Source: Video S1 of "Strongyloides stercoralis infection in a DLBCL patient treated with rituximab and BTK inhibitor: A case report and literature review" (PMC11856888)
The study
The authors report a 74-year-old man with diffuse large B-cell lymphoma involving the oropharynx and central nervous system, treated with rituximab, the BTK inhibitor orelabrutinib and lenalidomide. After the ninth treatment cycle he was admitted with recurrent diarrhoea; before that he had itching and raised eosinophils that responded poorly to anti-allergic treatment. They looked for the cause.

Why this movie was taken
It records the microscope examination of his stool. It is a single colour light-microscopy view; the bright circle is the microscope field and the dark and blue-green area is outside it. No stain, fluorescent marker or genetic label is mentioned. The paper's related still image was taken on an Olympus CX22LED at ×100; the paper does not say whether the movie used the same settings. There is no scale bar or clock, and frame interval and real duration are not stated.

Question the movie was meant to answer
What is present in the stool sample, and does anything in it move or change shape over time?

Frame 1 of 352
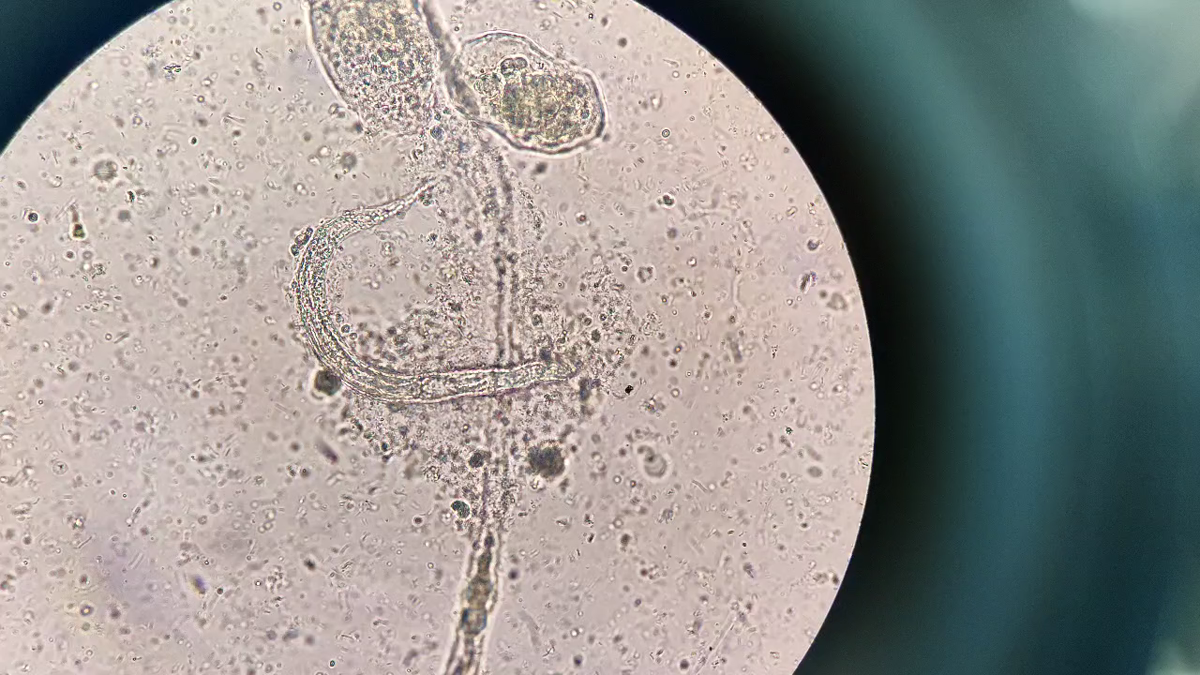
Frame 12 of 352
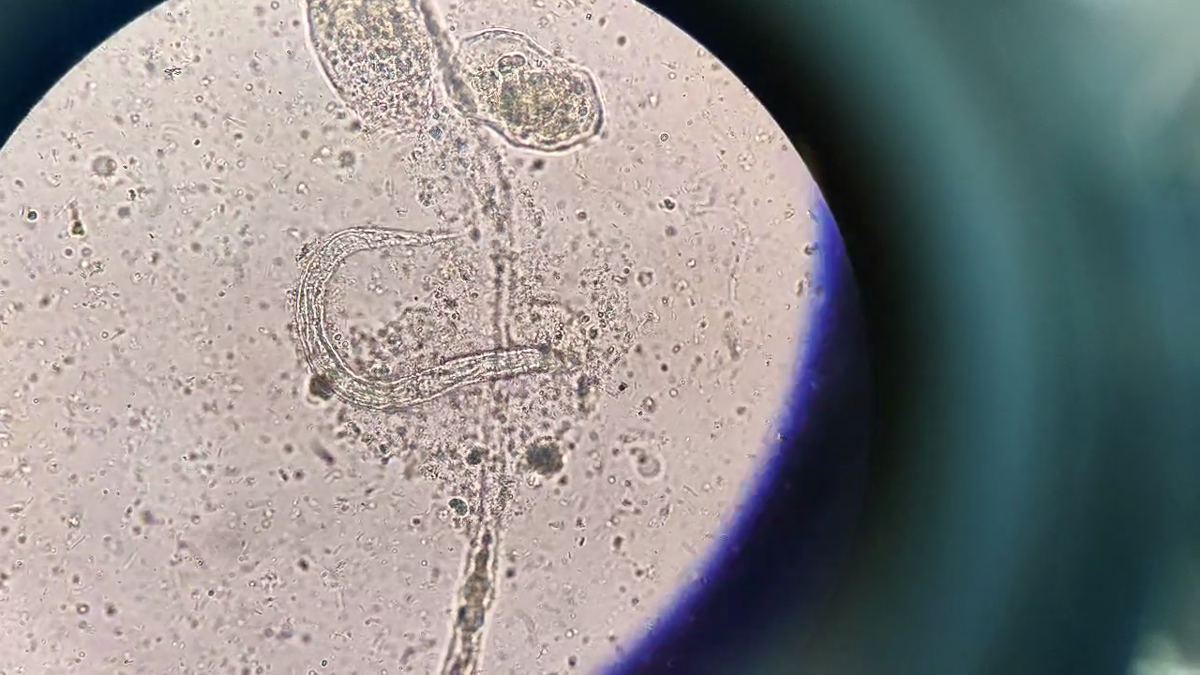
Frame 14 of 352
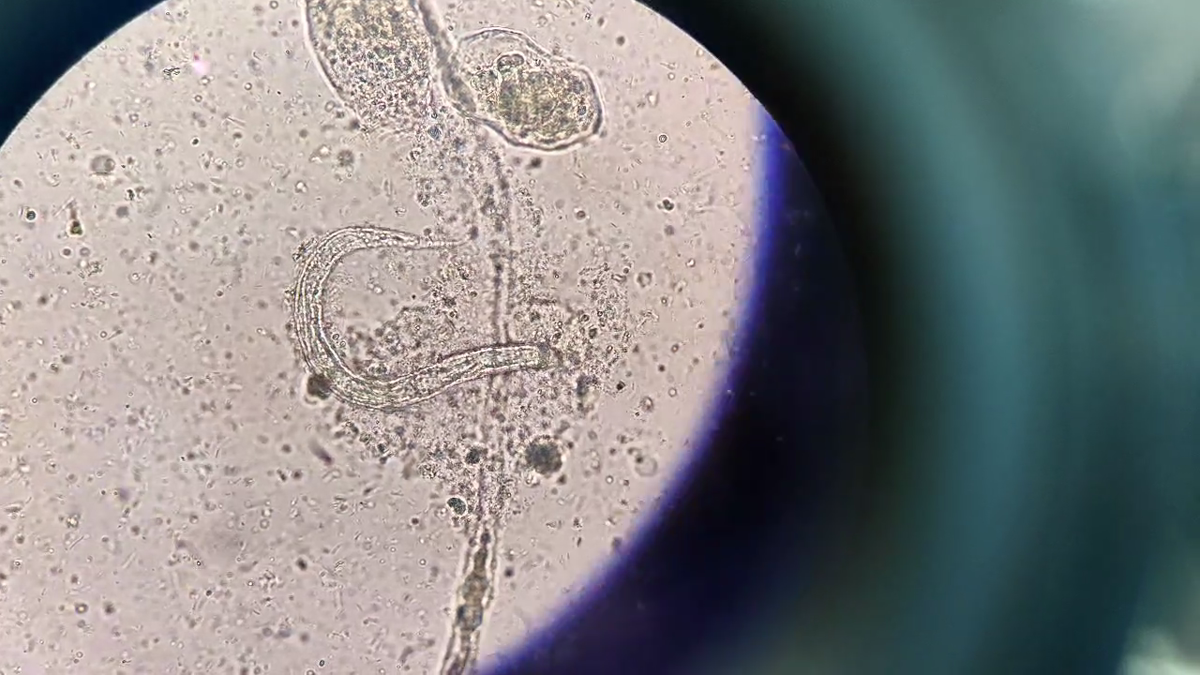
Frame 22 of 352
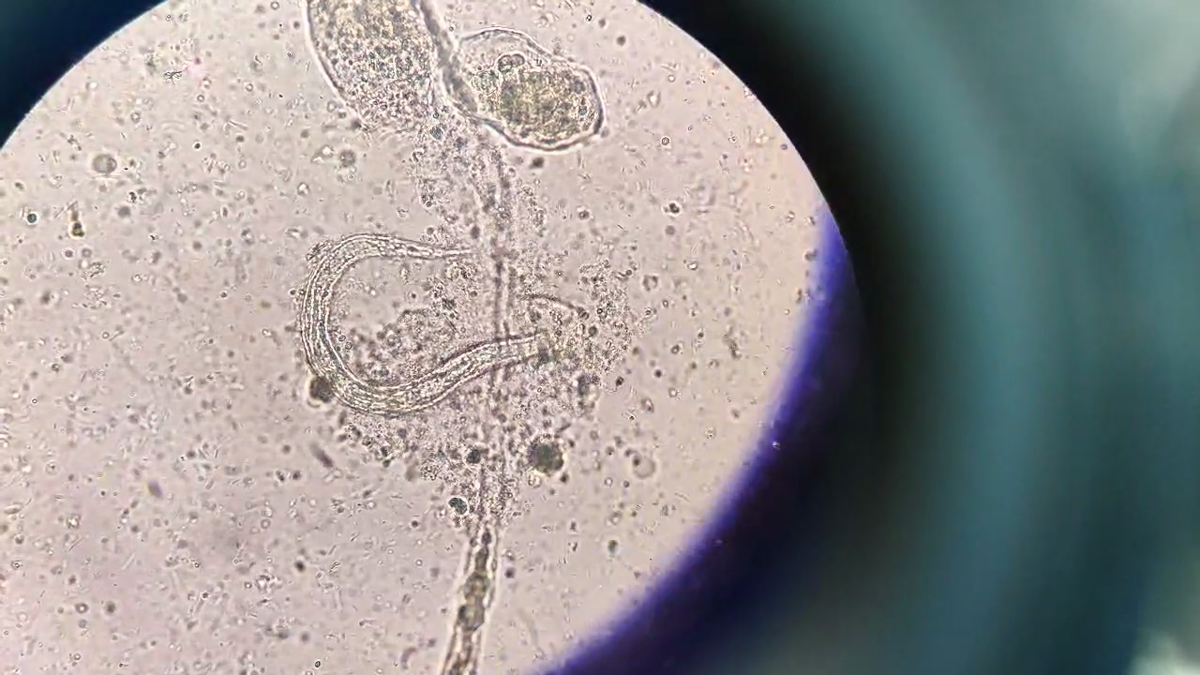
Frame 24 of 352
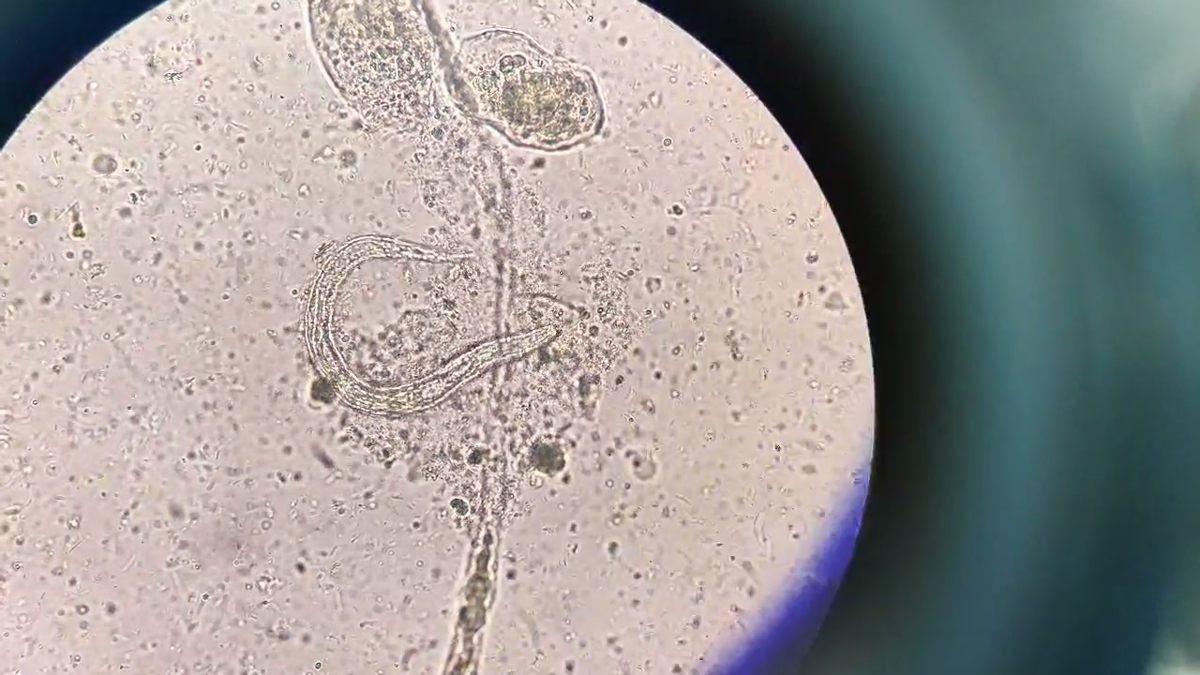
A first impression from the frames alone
Some suspended particles drift steadily through the mount while the sacs, strand and large dark particle stay put. Seen: the pale round body starts about level with the large dark particle and ends well below it, several larva widths away. The paired dark particle (followed from about 81 to 352) and at least two other dark grains move the same general way. A grey rod and a clump near the field edge keep their places relative to that edge, so stage or camera motion cannot explain it. The grains move at a fairly even pace while the larva alternates between slow bends and quick flicks. Inference: a slow flow, from evaporation, wicking or settling, is likelier than stirring by the larva. This corrects the notes: fixed landmarks exclude movement of the whole slide, but they may simply be stuck to the glass and do not exclude flow. The bend reversals and alternating curves still need muscle, but slow shifts of the larva and of the small dark body could partly be flow.

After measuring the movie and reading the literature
Fluid creeps past a worm that stirs it
Loose specks in this stool sample drift past a stuck strand and sacs in a slow, mostly one-way current, and near the tail the worm appears to push them back and forth on top of that current.

What cannot be settled comes first: with one larva, one clip, no clock and no dead or sealed control, the cause of the current is untested.

The drift itself is real. My first control was partly circular, since the sacs and strand were used for registration, so I repeated it with the round field edge alone. Three landmarks stay within 4.1 px while the pale round body and paired dark grain travel about 180 and 270 px down the image. The grey rod and edge clump stay beside the field edge in all six frames viewed. The first reader's observation is confirmed, with the proviso that the pace is uneven.

The drift extends beyond the head side. Of the faster tracks, 84 of 93 on the right and 82 of 85 on the left run down the image, passing around the stuck clump. Slower tracks are more mixed: 24 of 131 right-side moving tracks run up, so a return layer is not excluded. Slow liquid flow in the mount is the likeliest explanation, about 90%.

Does the larva stir the fluid? For the steady head-side drift there is little sign: both named grains went downstream in 31 of 31 intervals while the tail tip stepped upstream in 14 of 31, and speed did not follow larval activity. One weak exception is the pale body's sideways steps, which just exceeded their null. On the tail side the answer differs. Jitter there is two to five times that on the right, and in two of three windows grains above and below the tail move in opposite senses, as expected around a bending body. Only 1 of 108 right-side tracks joins this jitter. Against it, only a quarter of far-left tracks are strongly coupled, the third window lacks the reversal, and direct agreement with the hand-read tail tip holds for one of three grains. I put local stirring at about 80%.

The interpretation is therefore partly supported: flow explains the steady drift, but stirring should not be dismissed near the tail. Flow does not explain the repeated reversals of the tail, whose tip moves about 5 px/frame. It may contribute to the slow downstream shift of the body centre (58 px), but the mid-body moved the other way.

The source paper reports only surviving larvae; Figures 1 and 2 do not show drift. The nearest work opened tracks particles in evaporating drops. Drift in a wet mount is ordinary; its value here is as a caution against reading worm displacement as crawling.

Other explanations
Stage or camera motion: tested with the field edge alone; cannot give 180-270 px when landmarks stay within 4.1 px; <2%. Mistaken identity: <2% for the named grains, though some short tracks, like the rod track, can jump. Zoom or distortion: 1.5% scale, several px at the margin; <2%. Larva as the main driver of head-side drift: no activity coupling, no significant tail coupling for the paired grain; but the pale body's x steps gave r=-0.46 against a shift null of 0.39, so a weak influence is not excluded; about 5%. Settling on a tilted slide instead of liquid flow: paths bend round the clump, depth unmeasured; 5-10%. Return layer or convection: 24 of 131 upward right-side tracks leave it open. First reader's claim that flow is likelier than stirring: holds for the steady drift, not for tail-side jitter.

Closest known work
Nearest opened: PMC5428518 (keyword passages), suspended particles carried by evaporation-driven flow in sessile drops, with outward and returning streams. Same: specks used as tracers of liquid flow in a small drying volume. Differs: open droplets, clean beads, known time and geometry, no worm; our driver is unknown. PMC13461727 (keyword passages): saline stool mount with motile S. stercoralis larvae; same sample type, drift not mentioned in passages read. PMC7794428 (keyword passages): sperm sticking to slides, no mount-drift passage found. PMC10167330: no match for drift. PMC5204149 (abstract only): passive drift versus active swimming in marine animals. Left as new: only a description of drift and stirring in this one clip.

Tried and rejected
Camera drift, zoom, swaps, repeats. Pearson r=0.73 and 0.85 between grain and tail-tip vertical steps: inflated by the last four intervals. Edge-only jitter: grey-pair r=0.92/0.94, but grey-bottle -0.32/-0.52, and window results vary: grey-pair 0.78, 0.28, 0.94 and bottle-pair 0.82, 0.83, -0.15. The 'rod low L' track goes up 22 px; it is a moving or locally carried object, not a fixed control. Rod autotrack discarded. Left-field mean speed not used: late frames include the tail. Nematode rheotaxis: no relevant paper found, not claimed. Tail tips hand-read, not overlaid; midlines overlaid.

